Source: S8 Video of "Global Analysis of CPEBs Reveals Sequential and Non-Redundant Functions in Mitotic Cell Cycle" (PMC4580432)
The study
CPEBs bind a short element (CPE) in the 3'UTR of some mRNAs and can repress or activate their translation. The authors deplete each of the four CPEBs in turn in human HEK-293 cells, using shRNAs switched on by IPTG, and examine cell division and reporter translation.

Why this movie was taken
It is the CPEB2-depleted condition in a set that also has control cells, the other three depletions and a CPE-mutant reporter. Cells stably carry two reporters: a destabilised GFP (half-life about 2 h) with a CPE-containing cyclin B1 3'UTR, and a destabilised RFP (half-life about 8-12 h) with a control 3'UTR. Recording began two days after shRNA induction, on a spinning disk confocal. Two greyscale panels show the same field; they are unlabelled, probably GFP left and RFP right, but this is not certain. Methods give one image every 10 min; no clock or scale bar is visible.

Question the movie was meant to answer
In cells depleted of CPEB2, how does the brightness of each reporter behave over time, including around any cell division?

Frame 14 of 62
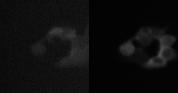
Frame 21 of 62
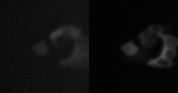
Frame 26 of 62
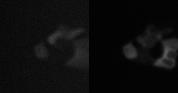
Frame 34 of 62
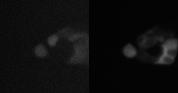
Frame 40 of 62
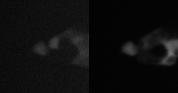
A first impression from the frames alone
The CPE reporter rises and falls hours before cleavage while the control reporter holds. Frames: probable GFP in the outer cell climbs to about twice its start by frames 34-40. It then fades through frames 48-58, is low at cleavage (frame 60) and stays low in the daughters. RFP remains clear until cleavage. Knowledge: a 2 h GFP follows recent synthesis and an 8-12 h RFP does not. Inference: without CPEB2, cyclin B1 3'UTR translation may still switch on but switch off before division, so starting and sustaining it could be separate steps. The same cell is compact for a long time, so the fall could instead come from general translational repression in a prolonged mitosis, which the slow RFP would hide. Only one cell shows it.

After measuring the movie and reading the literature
GFP pulse fades before a delayed division
In one cell depleted of CPEB2, a short-lived green reporter about doubled and then lost about two fifths of its peak over the three hours before the cell divided, most simply because a pulse of synthesis ended on time while division itself was late.

The tests that would decide the claim are missing: no CPE-mutant or matched short-lived GFP in CPEB2-depleted cells, no chromatin marker in this cell, no second CPEB2 reporter movie. What follows concerns one cell.

That cell, at the edge of a CPEB2-depleted cluster, divides near the end of the movie. Its probable GFP, made from a CPE-containing cyclin B1 3'UTR mRNA, rises 2.2-fold (14.6 to 32.7) by frames 34-41 and falls to 20.1 by frames 54-58; cleavage is first seen at frame 59. Integrated over the cell the rise is 1.6-fold, since the cell compacts. GFP/RFP goes 0.31, 0.57, 0.37. A bright neighbour and the empty background stay flat, so bleaching is excluded. The daughters' summed GFP equals the mother's, so nothing more is lost at cleavage.

The observation stands; the proposed meaning, that CPEB2 sustains rather than starts translation, cannot be decided. With a 2 h GFP, inferred synthesis rises almost threefold and returns to its starting level. With a 3-4 h GFP it ends near or at zero. The fall is therefore the end of a pulse, of uncertain depth.

The unusual part is that cleavage comes 3-4 h later. In 5 of 5 divisions in the other movies the dark nucleus in the RFP panel fills in only shortly before cleavage. The outer CPEB2-depleted cell is already filled and compact for about 32 frames. That suggests mitosis of 5 h or more, though some interphase frames also score as filled and the usual RFP jump at rounding is absent. A CPEB2-depleted cell in the histone movie takes from frame 12 to frames 40-43 to separate, and Fig 2B shows such delays in many cells. A pulse that ended while division was late is the simplest account (about 60%). General mitotic repression, published at about 35%, may contribute, and the slow RFP would hardly show it. None of the 5 comparison divisions shows the same rise and early fall, but GFP is clipped in three of them and none was similarly delayed.

The paper prints this field bright at 5 h 30 and divided and dim at 8 h 50, without describing the fall. It calls CPEB2-depleted cells defective in raising GFP, with bursts in 2%, and shows short GFP poly(A) tails in them throughout, which gives the switch-on idea no support; yet this cell does rise modestly. Supplementary Figs I and J could not be displayed. The nearest paper is the source itself; what is left as new is one cell's timing.

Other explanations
1. General translational repression in a long mitosis (about 20% as the main cause; may add to the above). For: about 35% global repression published; the RFP cannot exclude it, since a full stop for 2.8 h leaves 0.78-0.85 of an 8-12 h protein and 0.85-0.91 is seen. Against: at a 2 h half-life the inferred drop is about 3.3-fold, more than 35%, and only back to the starting level; at 3-4 h this objection weakens. Untested.
2. CPEB2 specifically sustains, rather than starts, cyclin B1 3'UTR translation (about 8%). For: in 3 of 3 CTRL/CPEB3 divisions GFP is at the display ceiling up to cleavage, and in 1 of 1 CPEB4 division it peaks 2 frames before. Against: 1 cell only; those cells were not delayed in the same way; clipping hides decline; Fig 4 shows short GFP poly(A) tails at every time point in CPEB2-depleted cells, so no population sign of a switch-on.
3. Shape, height or focus (about 8%). Compaction explains part of the rise. Against: GFP/RFP in the same mask rises 1.8x then falls, and the neighbour is flat. Unequal depth blur of the two panels is untested.
4. Change in mRNA or GFP degradation (about 4%). Untested in this cell; the paper reports bulk mRNA constant.
Bleaching, lamp or display rescaling: excluded by the steady neighbour and background.

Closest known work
Nearest: PMC4580432 (opened, the source). Same cell; CPE-dependent GFP burst before division in controls, weak in CPEB2 depletion, plus metaphase delay. Left as new: only that in 1 cell the modest rise is over 3-4 h before a late cleavage.
PMC4548207 (opened, passages): about 35% global and stronger gene-specific translational repression in mitosis. Differs: RPE-1, ribosome profiling, no CPEB depletion, ordinary mitosis.
PMC2946930 (opened, in part): arrested HEK293 and NIH3T3 cells need new cyclin B1 transcription and translation or they slip. Differs: drug arrest, no 3'UTR reporter or CPEB.
PMC5089860 (opened, passages): CPEB4 phosphorylated by ERK2/Cdk1 in M phase. Differs: CPEB4, not CPEB2 depletion.
PMC9465852, PMC7599166: abstract openings only, not opened.

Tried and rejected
Bleaching, lamp or panel focus: rejected, neighbour GFP flat at 40-49. Background drift: rejected, empty ROIs flat. GFP loss at cleavage: rejected, daughters sum to the mother. Comparing peak-to-cleavage lag with CTRL and CPEB3: limited, GFP plateaus at a fixed 214-233 (clipped), so only 'not below the ceiling' (tracks hand-anchored). Dating mitotic entry by an RFP jump: failed, only about 12% in this cell. Dating it by nuclear-hole loss: 5 of 5 comparison divisions fill before cleavage, but interphase frames sometimes score as filled and the outer cell never shows a clear hole, so only a soft bound. Telling shut-off from return to baseline: failed, depends on the GFP half-life. Supplement images: not displayable.

